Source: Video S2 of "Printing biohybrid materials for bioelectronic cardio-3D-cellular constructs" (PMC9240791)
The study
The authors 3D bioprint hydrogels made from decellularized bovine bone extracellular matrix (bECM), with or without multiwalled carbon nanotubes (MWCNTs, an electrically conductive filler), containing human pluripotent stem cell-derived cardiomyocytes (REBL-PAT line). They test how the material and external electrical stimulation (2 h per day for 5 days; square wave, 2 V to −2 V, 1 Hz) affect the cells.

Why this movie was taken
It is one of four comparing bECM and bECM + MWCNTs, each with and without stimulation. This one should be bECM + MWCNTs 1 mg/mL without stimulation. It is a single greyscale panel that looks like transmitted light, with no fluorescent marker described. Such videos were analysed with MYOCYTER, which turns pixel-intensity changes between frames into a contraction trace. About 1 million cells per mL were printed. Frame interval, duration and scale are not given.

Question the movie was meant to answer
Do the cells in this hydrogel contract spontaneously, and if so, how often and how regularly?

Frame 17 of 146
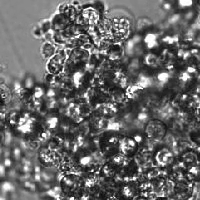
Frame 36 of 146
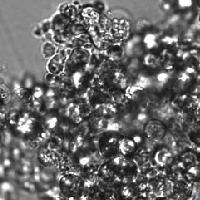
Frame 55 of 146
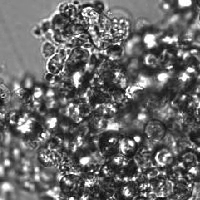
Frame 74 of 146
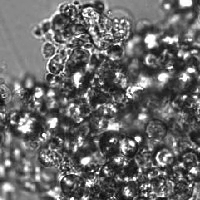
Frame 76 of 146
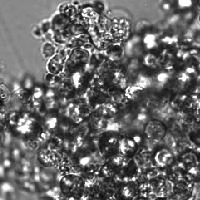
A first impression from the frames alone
The lobe and far-flank group alternate one-for-one with nearly the same mean period, so they may be loosely coupled rather than independent. The notes call these separate clocks, but the tracked times show more order. Lobe onsets are about 16, 57, 89 and 126; far-flank onsets are about 31, 63 and 105. Each of the first three lobe beats is followed by exactly one far-flank onset, after about 15, 6 and 16 frames. The mean intervals are about 36.7 and 37 frames. Each far-flank release (13-16, 46-49, 79-82, 119-121) also comes before or at the next lobe onset. Weak electrical, mechanical or stromal-cell coupling with variable delay could hold two pacemakers in loose one-to-one order without synchrony. Two unrelated pacemakers with similar rates could also alternate over so few cycles, and the last expected far-flank onset may fall after the movie ends. Timings are seen; coupling is inference.

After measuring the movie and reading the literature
Alternating heart-cell groups: real timing, coupling untested
Two patches of lab-grown heart cells do take turns beating in this short clip, but patches with similar rates often do that by chance, and the clip is too short to tell chance from a weak link between them.

Whether these groups are coupled cannot be settled from this clip. The direct tests, imaging voltage or pacing one group, cannot be run on a recording of movement, and the statistical test has little power: with three delays it would detect simulated coupling in only 3-25% of cases.

What is seen is sound. The construct does not beat as one tissue: tracking small blocks shows at least four contractile units. The protruding lobe shortens at frames 16, 57, 88 and 125, and the right flank at 31, 64 and 105, so 7 of 7 onsets agree with the first reader. Noise is about 0.01 px against movements of 0.2 to 1 px. Flank beats two and three shift by up to five frames with the cells chosen.

The alternation is weak evidence for coupling. Independent units with these periods alternate in 49-79% of simulated runs with the same number of beats. The delays are no more consistent than chance gives (P = 0.35-0.73; 0.16-0.39 with the lower flank cells). Release of one group before onset of the other adds little, since it follows from the order and duration of contractions.

Some measurements lean the other way. A third unit, in the lower centre, also keeps its place, so lobe, lower centre and flank fire in one order throughout; independent units do this in 10-43% of matched runs. The lower-centre group follows the lobe closely in 4 of 4 beats (P about 0.10). A fourth unit fires once, near frame 34, and visibly pulls the lobe, so mechanical contact exists.

The sister movie of stimulated gel without nanotubes offers a comparison, not a control for this sample. One of its six unit pairs alternates for nine onsets while phase moves from 0.20 to 0.84, then slips. Long alternation therefore does not require locking. In the stimulated nanotube movie the strongly moving blocks share one beat (median correlation 0.96), and the unstimulated plain gel shows no convincing beats.

The best explanation is several separately paced patches, at 0.75, with electrical or mechanical coupling sharing most of the rest. The paper calls this condition erratic and plots one trace per sample in Figures 5B and S11b; it does not separate groups in what I read. Independent neighbouring rhythms are known from spheroid pairs and clusters. I infer, without rerunning MYOCYTER, that a whole-view trace may mix several rhythms and so look arrhythmic. Minutes of recording, with one group paced, would decide.

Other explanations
1. Weak electrical or stromal coupling with variable delay: 0.12. For: 3 of 3 cycles one-to-one, fixed three-unit order. Against: nothing beyond chance in 4+3 onsets; delays of 6.6-17.3 frames (about 0.3-0.9 s if the file runs at 20-24 fps, inferred from Figure 5 rates) are far longer than the 0.7-11 ms of fibroblast-bridged pairs. Untested: voltage, calcium, junction block.
2. Mechanical coupling: 0.09. For: lobe onsets follow flank half-releases by about 0-10 frames; one unit visibly drags the lobe at 32-44, so mechanical contact exists; the lobe interval spanning that pull is its longest (41.3 frames, one event). Against: release-before-onset follows from alternation with contractions of about 17-21 frames. Untested: pacing or stretching one group.
3. Flank trace is passive pull by the lobe: 0.03. Against: flank onsets occur after or between lobe onsets with a separate convergent field. Some cross-talk is likely at the border, and the first flank beat overlaps the strong unit's pull (onsets 31 and 34).
4. Shake, repeated frames or tracking artefact: 0.01. Against: 0.010 px control noise; no comparable beats in mmc2 by the same tracker, while clear beats are found in mmc4 and mmc5.

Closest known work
Nearest: PMC8313529 (opened): one illustrated pair of hiPSC-cardiomyocyte spheroids beats independently (0.86 and 1.54 Hz, repeated phase overtaking) and synchronises on compression. Same: neighbouring groups with own rhythms. Differs: spheroids between plates, tested coupling.
PMC13405318 (opened): label-free video finds local synchronous subgroups rather than global synchrony. Differs: clusters not in a printed hydrogel, no alternation.
PMC3123623 (opened): fibroblast-joined cardiomyocyte networks lose and regain synchrony; millisecond delays. Differs: designed, electrically recorded pairs.
PMC4710702 (opened): regional calcium synchrony in iPS-cardiomyocyte clusters varies and can be lost.
PMC8178324 and PMC12900431: seen only as search results.
Left as new: only that several rhythms coexist in this particular printed gel, in one movie.

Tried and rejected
Whole-frame difference traces: dominated by shake and repeated frames. Local strain: groups deform at their own times, but noisier than displacement. Random-order count, 1/35 for LFLFLFL: would favour coupling if taken at face value; rejected as a null because near-periodic units of equal rate alternate by construction. Phase concentration: kept, but its power is only 3-25%, so its negative result is weak. Three-unit order: 10-43% by chance, not established. A run of 9 alternating onsets as in mmc4 arises in 31% of independent simulations. mmc4's red unit firing near every second beat of the main group: two events only.

